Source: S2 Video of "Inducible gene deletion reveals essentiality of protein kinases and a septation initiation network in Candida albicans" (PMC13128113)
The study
The authors take protein kinase genes for which they had not obtained homozygous deletion mutants and remove the last gene copy on demand with the FLP recombinase, then follow what the cells do. Strains derive from the wild-type reference strain SC5314.

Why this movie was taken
It follows cells after deletion of orf19.3456, a previously uncharacterized predicted protein kinase gene. Conditional mutants carrying a single FLP-deletable copy were grown overnight in an inducing medium (YCB-BSA-YE) so that almost all cells lost the gene, then diluted in water, placed in a 35 mm dish, covered with YPD agar and kept at 30°C. Wild-type and control strains were filmed separately. Single panel, transmitted light (DIC), inverted microscope; no fluorescent marker. One image every 5 min for 24 h; the clock at bottom right reads hours:minutes. No scale bar is shown.

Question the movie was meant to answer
How do cells grow, what shapes do they take, and what becomes of them over 24 h after this kinase gene has been deleted?

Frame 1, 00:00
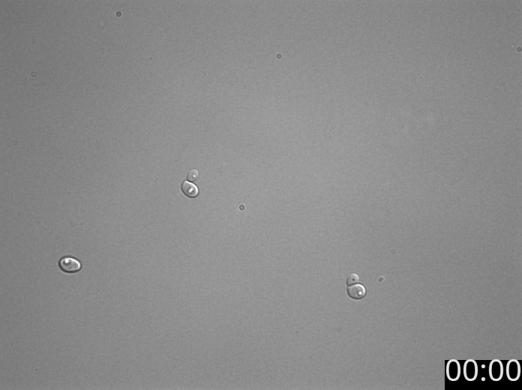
These are *Candida albicans* cells that have just been given rich medium at 30°C, conditions in which wild-type cells normally multiply as budding yeast. In that cycle, Cdc42 and actin direct secretion and wall synthesis to one site, septins form a collar at the neck, the bud first extends at its tip and then swells evenly, the nucleus divides across the neck, and a septum is built and digested to free the daughter. Protein kinases time most of these steps, and if the cycle stalls while polarized growth continues, buds can elongate into filaments. The experiment asks which of these steps, if any, needs orf19.3456. FLP should have excised its last copy during overnight induction, but DIC cannot show genotype, and kinase made earlier may persist until growth dilutes it.

So far the cells look like ordinary yeast. One is a single unbudded oval, and two are mothers each carrying one smaller, rounded bud across a narrow neck, so they had been able to polarize and bud before filming. Smooth, refractile outlines suggest intact cells, and the bright internal granules are probably lipid or vacuolar inclusions. Whether the buds are growing or paused after the overnight culture cannot be told from one frame.

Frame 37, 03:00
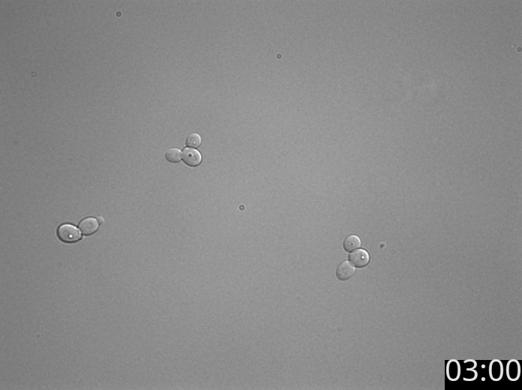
All three founders leave the overnight pause and bud anew, so the deletion has not yet blocked cell-cycle entry, polarity or wall growth. For about 1.5 h the cells only enlarge modestly and become rounder and less refractile, probably as they take up nutrients and rebuild growth capacity before Start, the G1 commitment step driven by cyclin-CDK. The single oval has a bud by 02:00. The mother farthest from it shows a tiny one then, and the third follows by 02:30.

Growth is then fast: within about 30–60 min the new buds approach their mothers in size, as smooth ovals with pinched necks. The oval's daughter already carries a small bud at its far end, suggesting that a full cycle finished, though nuclei are not visible. The two older buds have grown but not rebudded, perhaps still below the size needed for Start. Daughters staying attached may simply reflect confinement under agar. Residual kinase could still be masking a defect.

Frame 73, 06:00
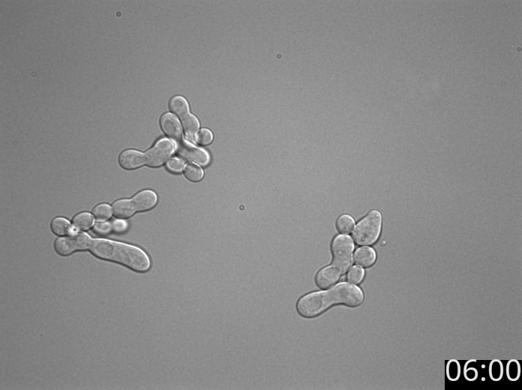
The youngest cells now keep growing without dividing normally, so budding gives way to swollen, elongated pairs in all three families. Until about 04:00 the cells still make rounded buds in quick succession. From 04:30 the latest buds outgrow their mothers, and the founder oval's second branch ends in a bud several cell lengths long by 06:00. In the third family one bud instead swells as a large sphere and draws out to a point from about 05:45. Between 05:35 and 05:55 the mothers of clubs in all three families also begin to bulge at the end facing the older cells, and their pairs shift off those cells. Polarity has thus returned to a second pole, and those earlier necks had probably been cut.

Wall synthesis and polarity therefore continue, while some later step probably lags. The necks within the new pairs are broad and lack a visible cross-wall, which hints at failed septation or delayed mitotic exit. In other work, *C. albicans* depleted of the mitotic-exit kinase Cdc15 divides several times, arrests as large-budded cells and then forms wide filaments without septa (PMC5995815). These clubs are too wide and constricted for typical hyphae. Nuclei and septa are unmarked, so the failing step remains open.

Older cells stay compact, and the onset after one or two cycles fits dilution of leftover kinase.

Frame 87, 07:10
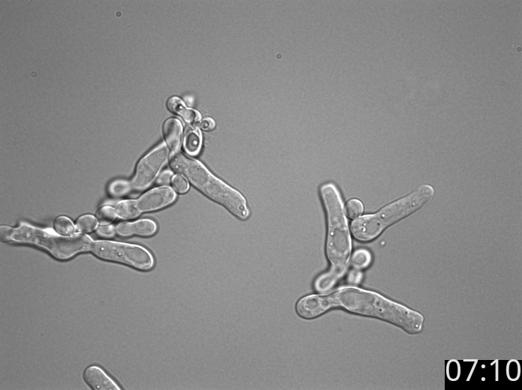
The first cells now die, while their relatives keep extending without separating. In the upper family, a branched chain that looked intact at 07:00 has collapsed by 07:10 into shrunken, refractile, granular lobes. Such sudden volume loss suggests rupture of the plasma membrane or wall and leakage of cytoplasm. Since several lobes fail together, they probably shared cytoplasm through unsealed necks, which would strengthen the case for failed septation.

Survivors grow mainly at their ends, now as long tubes. One pear-shaped cell sends out a narrow projection. The longest earlier club nearly stops extending, while the opposite end of its branch grows out as a knobby tube. Polarity has therefore apparently moved to a new site, and the uneven outline suggests that secretion there is poorly focused. Some lobes behind growing ends shrink, perhaps because cytoplasm moves forward, although they also drift out of focus. Smooth oval bodies inside could be nuclei or vacuoles, so mitosis cannot be scored. The older round cells remain small.

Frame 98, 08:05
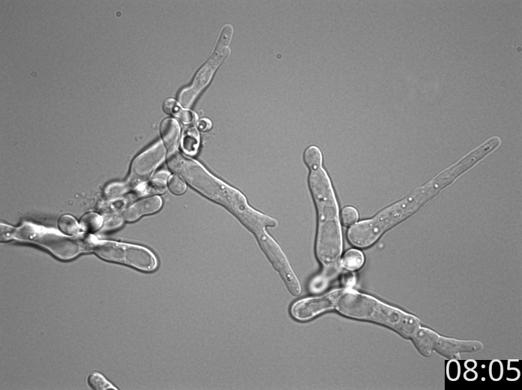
The surviving cells now put nearly all their growth into narrow tips, while another multilobed cell bursts. Between 07:20 and 07:25 a chain in the left-hand cluster abruptly shrinks and spills granules beside its base, where they stay. Escaped contents favour lysis over slow wasting, and the joint collapse of its lobes again suggests shared cytoplasm. Turgor probably breached a weak wall or neck, but the breach itself is not resolved.

The pear-shaped cell roughly doubles in length as a straight, tapering tube, so its polarity site is stable. Elsewhere polarity is less steady. In the upper family, one club's tip forks by about 07:30, then one prong stalls as a spur while the other extends. A new tube emerges from behind the dead chain, sharp by 07:20, and its tip also forks at about 07:50: one prong stays as a rounded shoulder while the other extends. This is what competition between two Cdc42 sites would produce. The lower-right club's tip becomes lobed and branched, and the upright club's tip pinches into a bud-like knob, so neck-forming machinery may still work. The narrower tubes suggest tighter secretion than in the earlier clubs. The lower-left club barely grows, so the cells' fates are diverging.

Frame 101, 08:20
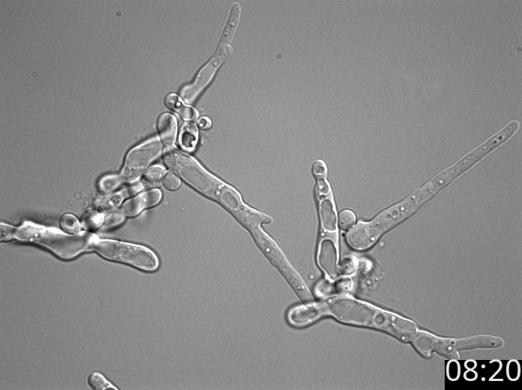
A third multi-lobed cell lyses, while its neighbours keep extending. Between 08:10 and 08:15 the upright club abruptly shortens and narrows, and granules appear beside the round cells at its base, then linger there. The club and its terminal knob shrink together, so they probably shared cytoplasm and the knob's neck had not been sealed. Because the debris lies at the base, the growing tip is an unlikely breach; an old neck or an adjoining round cell is more plausible, though the rupture itself is not resolved.

Loss of turgor would let the stretched wall recoil. Large smooth ovals now stand out inside the shrunken club and nearly fill its width, which favours vacuoles over nuclei and suggests that cytoplasm escaped before these compartments broke.

The pear-shaped cell's tube, the upper tube, the forked club's surviving prong and the lower-right tip all lengthen steadily, so polarized secretion continues until lysis. The lower-left club remains nearly arrested but intact.

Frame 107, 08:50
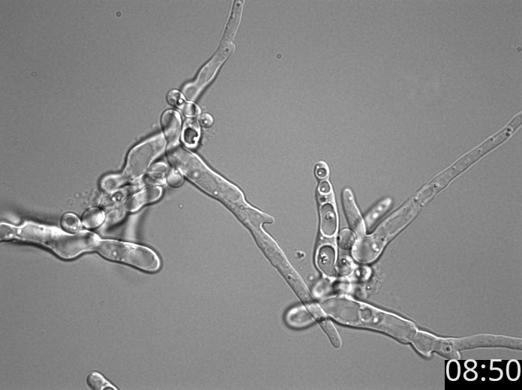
The surviving cells start new growth sites while their existing tips keep extending, so polarity is no longer confined to one site per cell. At the rounded base of the pear-shaped cell, a bump appears by 08:20–08:25 and a second process by about 08:40. Both become slender tubes within minutes, while the cell's long tube still advances out of view. The first bump seems to rise from the pear-shaped cell's own outline; the second starts behind it, so an overlapping older cell could be its source. The pear-shaped cell's polarity is thus probably less exclusive than its single straight tube suggested: Cdc42 may be forming extra sites, perhaps because the distant tip no longer suppresses them.

In the left-hand cluster, another out-of-focus process emerges by about 08:20, reaches the lower-left club by 08:35, and passes behind it to appear faintly on the far side by 08:50; its parent is hidden.

The forked club's prong now crosses its neighbour, whereas the lower-left club stays arrested. No new lysis is evident. In the dead upright club, the ovals persist and now contain granules, which further favours vacuoles that outlasted the leak.

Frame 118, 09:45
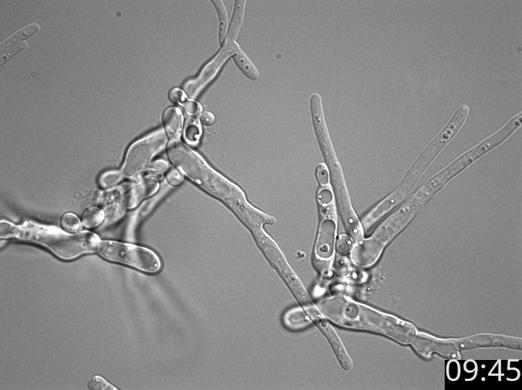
The survivors now spread mainly by making more tubes, so polarity and wall synthesis still work and no new lysis is evident. The two processes at the pear-shaped cell's base lengthen steadily into long, smooth, almost parallel-sided tubes, much more hypha-like than the earlier clubs. Each has therefore kept its own stable secretion site, without visible mutual suppression. Whether they have septa or nuclei cannot be seen.

A stalled site also restarts. The upper tube's shoulder, left by the fork at 07:50, stays rounded until about 09:25 and then grows out as a branch. It starts before a tube entering from above touches the upper tube at 09:35–09:40, so contact did not trigger it. A losing polarity site thus keeps, or regains, the ability to grow.

In the left-hand family, the forked club's prong slows and stops by about 09:30. A blurred process appears near its base by 09:10, and blurred processes fan out below the arrested lower-left club, one continuing the process that passed behind it. Growth may be shifting to these new sites, though their parents are hidden.

In the dead upright club, the lowest oval vanishes by 09:45, probably a leftover vacuole finally collapsing.

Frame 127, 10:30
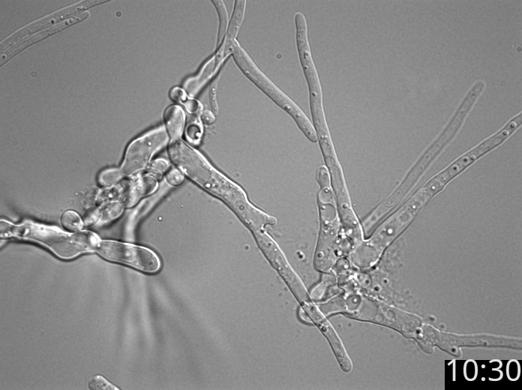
The lower-right club lyses, but the pear-shaped cell keeps growing beside it. Between 10:00 and 10:05 the club's wall jumps inward and its outline goes faint, its opposite lobe shrinks, and granules scatter around its base and along its flank, leaving pale vacuole-like ovals inside. The joint failure of lobes again fits shared cytoplasm, though the breach is hidden.

In the same five minutes, one of the two newer tubes at the pear-shaped cell's base stops and dims, and the round cell beside the pear-shaped body turns granular. This tube was therefore probably connected to the lysing club or a hidden neighbour, rather than to the pear-shaped cell. The other tube extends steadily throughout, so its cytoplasm was probably separate.

In the upper family, the shoulder branch becomes a long tube reaching that surviving tube. The tube from above passes across the upper tube and emerges near the round cells by 10:10–10:15 as a thin process. Out-of-focus tubes also spread below the arrested club. The forked club's prong has stopped but looks intact, so arrest need not mean immediate lysis. In the dead upright club, its largest remaining oval disappears between 09:50 and 09:55.

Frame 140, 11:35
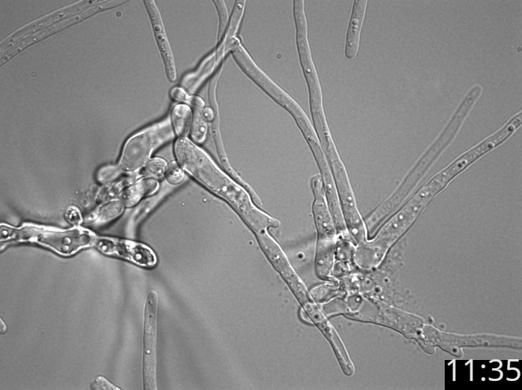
The long-arrested lower-left club now loses turgor, while tubes elsewhere keep extending. Between 11:10 and 11:15 it narrows, its tip pulls back, and its contents condense into refractile granules and vesicles. The lobe behind it and the round cell at its base shrink in the same five minutes, as expected if their cytoplasm was continuous through an unsealed neck, although a shared injury could do the same. Little debris appears outside, so open rupture is less certain than in earlier deaths; a small leak or internal collapse is possible. This club barely grew for about three hours first, so losing polarized growth can long precede loss of turgor. The forked club's prong is similarly stopped but still intact.

The shoulder branch of the upper tube passes the pear-shaped cell's base, and the thin tube from above nears the forked club's spur. Three other tips grow steadily into view from cells outside, two from above and one from below, and a blurred process emerges near the pear-shaped cell. Polarized secretion therefore persists in many survivors. The dead upright club loses its remaining large ovals by about 11:05.

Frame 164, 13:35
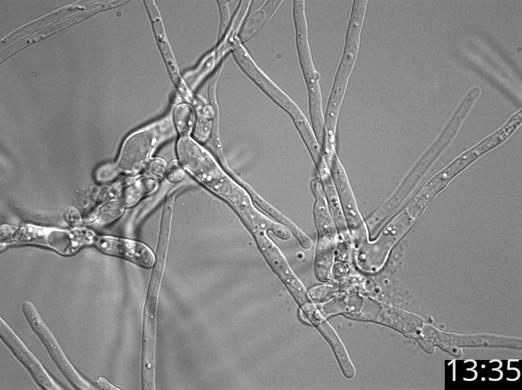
Growth continues mainly at the tips of surviving tubes, and polarity returns to a second abandoned site. The forked club's old spur lengthens from about 12:00 into a blunt finger, then stops by about 12:35, while the rival prong stays arrested. As at the upper tube's shoulder, a stalled site can thus be reused, perhaps here because polarity proteins are released from the failing prong. The spur restarts as the tip of the thin tube beside it passes, which may be coincidence or a response to contact. That tube also stops by about 12:35.

Elsewhere, tubes from above and below extend in among the families, and a second branch grows from the upper tube's shoulder by 11:55. No new lysis is evident, and the pear-shaped cell still looks intact, with more bright inclusions.

In the lower-left club, vesicles give way to large, smooth, probably vacuolar compartments between 12:15 and 12:25. Several vanish abruptly between 13:30 and 13:35, leaving granular contents. Membranes inside the deflated club therefore keep fusing and failing hours after it collapsed, either passively or during slow dying.

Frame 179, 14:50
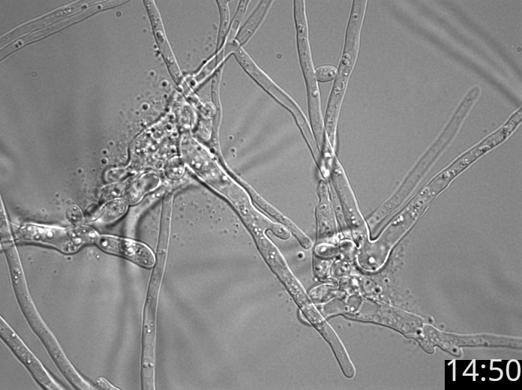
The swollen body of the upper family lyses, while other cells keep extending. Between 13:40 and 13:45 it loses its smooth, refractile outline and fills with granules, and debris scatters around it. The particles then barely move, as expected for one rapid turgor-driven release into agar. Its terminal knob shrinks, and the upper tube attached to it narrows in the same five minutes, which suggests continuous cytoplasm over many cell lengths. The upper tube's newer branch also changes contrast then, so it was probably part of the same compartment.

One tube entering from above makes a rounded side bud, from a tiny bump at 13:30–13:35 to an oval by about 14:25. Some cells can therefore still switch from tip growth to even expansion, although a sealed septum remains undemonstrated. A tube from below grows steadily past the lower-left club.

Refractile lobes appear beside the pear-shaped cell's base by 14:25, either a new bud or swelling of a hidden cell. The forked club's basal lobe lies against the lysed body but keeps its width and mobile inclusions, so the breach did not drain it. Bright inclusions have gathered by 14:35 in the small round cell at its base.

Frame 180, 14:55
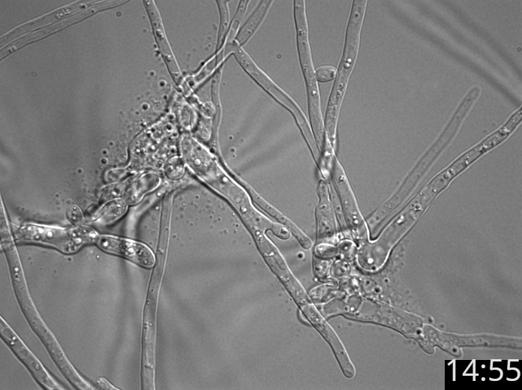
Little changes in these five minutes, but the forked club still has fluid, mobile contents. Bright inclusions in its basal lobe and along its shaft have rearranged, while its wall outline and width hold and no fresh debris appears around it. It therefore still holds turgor more than an hour after its neighbour burst. Mobile inclusions alone do not prove that the club is alive, since small particles can also diffuse in dying cytoplasm, and at this interval diffusion cannot be told from motor-driven transport.

Inclusions also shift in the pear-shaped cell and in several intact tubes. By contrast, the main granules in the lower-left club keep almost the same positions, as expected if its cytoplasm has condensed or gelled during its long breakdown. The lysed upper body and its scattered debris are also nearly static, so its release of contents appears finished. No tip in view extends clearly, and no new lysis occurs.

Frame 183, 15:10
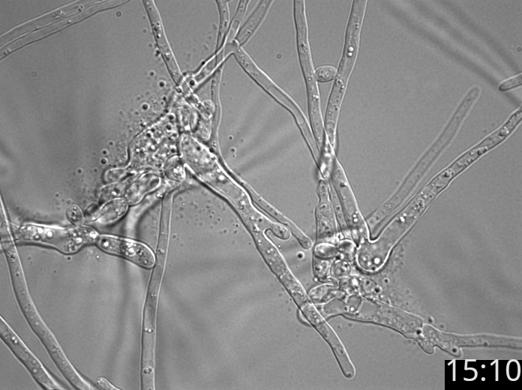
Polarized growth continues in at least one survivor and is starting in another, while most cells in view are stopped. A new tube enters beside the pear-shaped cell's long tube, from a trace at 15:00 to more than a tube width of blunt tip by 15:10. Its steady, parallel-sided advance implies focused secretion and enough turgor to stretch new wall, 15 h into the movie. Its parent is outside the view.

The small round cell overlapping the forked club's base also changes. Bright inclusions cluster against one side, where its outline begins to bulge at 15:10. This looks like a new polarity site in an old yeast-shaped cell that had stayed round for about nine hours.

By contrast, both prongs of the forked club, the thin tube beside it and the blurred tube next to the pear-shaped cell do not lengthen. The side bud also keeps its size, so its swelling has at least paused. The forked club holds its width and its inclusions keep redistributing, so its membrane is probably still intact. No new lysis is evident, and the lower-left club's contents stay nearly fixed.

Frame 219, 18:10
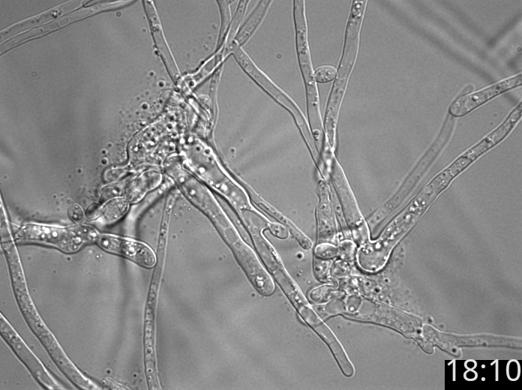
The small round cell at the forked club's base grows out as a new broad club, while older tips stay stopped. Its bulge becomes a blunt tip by 15:20–15:25, with no narrow neck visible, so it elongates directly rather than budding. The club then extends by about a quarter of its own width every 5 min until about 17:05, slows, and nearly stops by 18:10. It therefore repeats the burst-and-arrest course of the earlier clubs, although its parent had stayed small and round. Bright inclusions cluster near its tip, while much of the shaft behind looks smooth, probably vacuolated.

The tube that entered beside the pear-shaped cell also stops, by about 16:35, with a swollen, blunt end. The tube beneath the families narrows abruptly between 16:30 and 16:35, and dark particles appear beside its lower part at the same moment, so it probably ruptured and released contents; granules then line its interior. The forked club keeps mobile inclusions; a curved boundary above its fork by 17:40 could be a vacuole edge or a septum. The pear-shaped cell remains intact.

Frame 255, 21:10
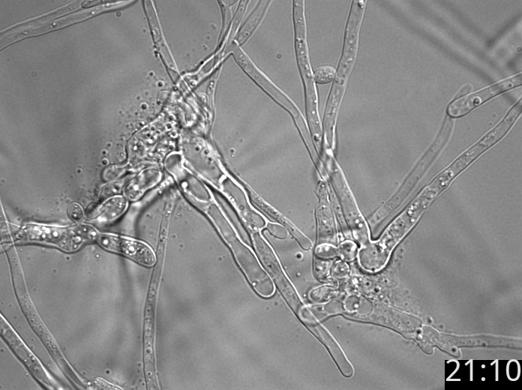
The remaining clubs stop growing and become mostly vacuole, with no new rupture evident. In the forked club, bright inclusions line the rim of a large smooth oval in the basal lobe by 18:40, as if its cytoplasm were squeezed to the edge. The newer club beside it keeps its length, loses most of the bright inclusions at its tip, and gains a curved boundary across its upper shaft by 19:30–19:40. Rearranging boundaries in the forked club favour vacuole edges over the septum I considered at 17:40; the newer club's fairly fixed boundary could still be either. Filling with vacuole holds volume with little new cytoplasm, so these cells may be starved, ageing or slowly dying. By 21:10 the forked club's basal lobe is paler, though its shaft keeps its width.

Elsewhere, the tube at the far left narrows abruptly between 19:20 and 19:25, suggesting lost turgor. The side bud keeps its size and its granular contents, so it has neither grown nor collapsed. The pear-shaped cell remains intact, and its inclusions still rearrange.

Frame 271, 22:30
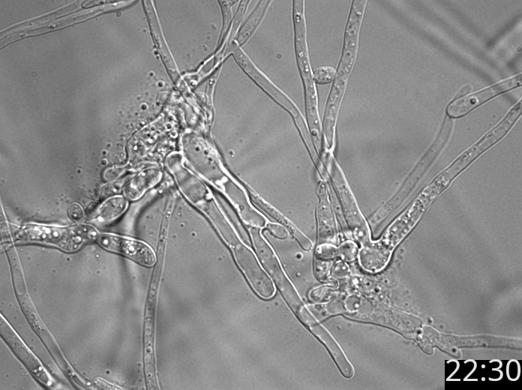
The clubs stay arrested, but their interiors are still reorganizing as large vacuoles press the remaining cytoplasm into thin rims and bridges. In the newer club, the oval boundary across the upper shaft changes shape by 21:25. A small round body and bright inclusions then gather there, forming a compact plug against one side by 22:30. A second thin boundary lies across the lower shaft, probably where another large vacuole ends. Such remodelling makes the upper boundary more likely a vacuole edge than the septum I had left open.

The forked club likewise holds bright material in a narrow bridge beside its basal lobe, and both clubs keep their width, so their walls still contain the contents. In the pear-shaped cell's tube, inclusions crowd into the stretch nearest the base, perhaps displaced by an expanding vacuole, although its outline stays firm.

No in-focus tip extends and no new lysis is evident. However, a blurred front moves steadily between the tubes from above and the pear-shaped cell's tube from about 21:20, probably a tube still growing in another plane. Arrest is thus not universal. Internal movement in the clubs may mean slow metabolism or passive membrane rearrangement in dying cells; without a viability marker, these cannot be separated.

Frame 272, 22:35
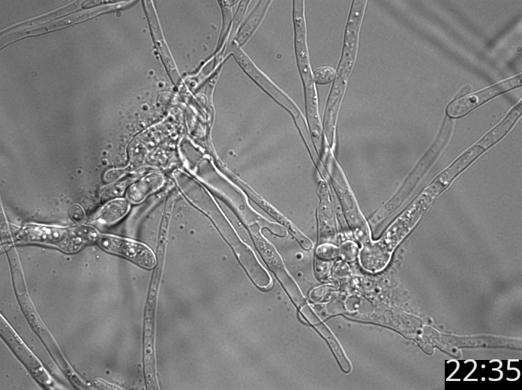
The forked club and the newer club beside it both lose turgor within these five minutes, ending their long arrest as intact, vacuole-filled cells. The forked club's basal lobe collapses to a much narrower profile, and its shaft, spur and prong slim down. The newer club thins and its tip pulls back, so wall that turgor had held stretched recoils elastically. Their simultaneous failure suggests connected cytoplasm through the hidden base, although rupture of one could also have injured the other.

The newer club's bright plug and upper boundary vanish, which fits a vacuole edge rather than a septum. The thin lower boundary persists, but both sides deflate, so any septum there did not protect the tip. Little fresh debris surrounds the shafts, so the breach is probably at the crowded base. Granules in the shaft below the fork may be displaced cytoplasm.

The pear-shaped cell remains intact. Arrest here thus preceded collapse by hours.

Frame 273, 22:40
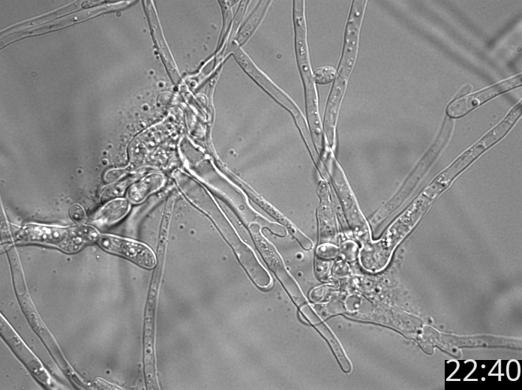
The collapse of the forked club and its newer neighbour is already over. Both keep their slimmed outlines, and the newer club's tip retracts no further. Their walls therefore recoiled within one 5-min interval and are now probably slack, as expected when turgor is lost through a breach rather than by gradual starvation. No fresh debris appears around the shafts.

The contents are still rearranging in one place. In the forked club, the granular material in the surviving prong's shaft now ends at the fork in a distinct rounded cap facing the emptied base; at 22:35 this edge was only faint. It is probably membrane, either a remnant of the retracted protoplast or a vacuole resealing and rounding up. A septum bowed toward the low-pressure side is also possible, but the prong deflated along with the base, so any such seal came too late or leaked.

Inclusions shift slightly in the pear-shaped cell's tube, whose outline holds. No tip clearly extends.

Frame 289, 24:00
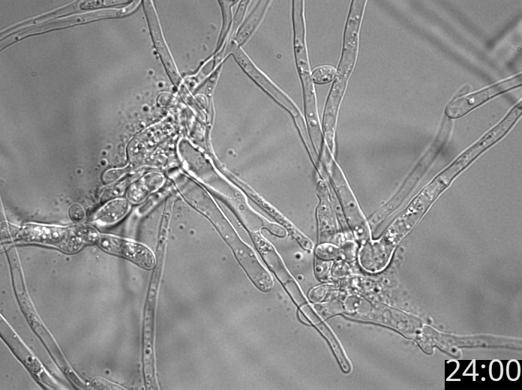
The two deflated clubs keep the width they fell to at 22:35, but what remains inside them breaks down. In the newer club, granules gather at the tip by 23:00. Between about 23:20 and 23:45 a pair of lips pulls inward from opposite walls where the thin lower boundary had lain, then disappears, leaving loose granules. This looks like membrane peeling off a slack wall, although the remnant of a septum cannot be excluded. In the forked club the rounded cap is lost by 23:25, the spur fills with granules, and other granules clump just below the fork, which favours retracted membrane over a septum there. A thin line crosses the prong lower down, either a septum or another membrane edge.

The pear-shaped cell keeps its outline and shifting inclusions, unlike the static contents of collapsed cells, but this does not prove viability. The out-of-focus front keeps advancing and reaches the pear-shaped cell's neighbouring tube by about 23:15, so some growth probably continues beyond the focal plane.

At 24 h, these families have budded, elongated without visible separation, then arrested or lysed. That fits a lost function in late division or wall integrity; without nuclear, septal or wall markers, this movie cannot say which.

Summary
A budding *C. albicans* cell must coordinate polarized wall growth with mitosis and septation, while its wall resists turgor. After FLP induction, all three founders still budded, by 02:00–02:30, and made rounded daughters until about 04:00. From 04:30 new growth became swollen, elongated clubs, probably as leftover kinase was diluted, and at 05:35–05:55 the clubs' mothers began growing at their other pole. Polarity therefore persisted while some later step apparently failed. From about 07:00 many tips narrowed into tubes, some forking or starting second sites. Multi-lobed cells then collapsed, each within one 5-min interval, most spilling granules: 07:05–07:10, 07:20–07:25, 08:10–08:15, 10:00–10:05 and 13:40–13:45. Lobes failing together suggest shared cytoplasm through unsealed necks. Other cells stopped first: the lower-left club stalled by about 08:25 and lost turgor at 11:10–11:15. Growth continued elsewhere, and a small round cell that had been quiet for about nine hours grew into a new club from 15:10, stopping by about 18:10. No in-focus tip clearly extended after that, but an out-of-focus process probably advanced until 24:00. Vacuoles filled arrested cells, and the forked club and its neighbour deflated at 22:35. The pear-shaped cell kept its outline to 24:00.

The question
The movie answers this partly. It clearly shows the course of growth: yeast-form budding (00:00 to about 04:00), attached clubs (04:30–06:00), long tubes (08:20, 13:35), then arrest with lysis or collapse in many cells (08:15, 13:45, 22:35). Loss of the gene therefore does not immediately stop budding or polarized growth, but normal yeast proliferation is not sustained. In the study's separately filmed control cells, budding starts on a similar schedule but cells stay oval and cover the field by 12:00, so medium and agar alone do not cause clubs, tubes or lysis. Cells with a K41R version of the kinase show the same sequence, which points to loss of kinase function. The final state of intact cells is unknown, because keeping an outline does not prove viability. Only three founding families are followed, gene loss is not verified per cell, and nuclei and septa are unmarked. A defect in mitotic exit, septation or wall integrity remains possible.

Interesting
1. Connected lobes collapse together (08:15, 10:05, 13:45), and the forked club and newer club deflate together at 22:35. Missing or leaky septa could explain this; moderately sure, since bases overlap. Depleting the mitotic-exit kinase Cdc15 also gives wide filaments that form one continuous compartment (PMC5995815). Calcofluor white, labelled septins or actomyosin ring, a nuclear marker and photobleaching of cytosolic GFP across necks would test it.

2. Polarity sites compete and can be reused. One tip forks by 07:30 and its stalled spur regrows at about 12:00–12:35, after its rival has stopped. The upper tube forks at 07:50 and its stalled shoulder branches from about 09:25. Growth is clear; release of limiting polarity proteins is a guess. Imaging active Cdc42 and the exocyst, or laser-ablating one tip, would test it.

3. Arrest precedes collapse by hours, with large vacuoles filling cells (18:40–22:30). This could be starvation, ageing or slow death, and low confidence is warranted between them. Vacuole and viability dyes, fresh medium, osmotic support with sorbitol and matched controls would separate nutrient limits from wall failure.

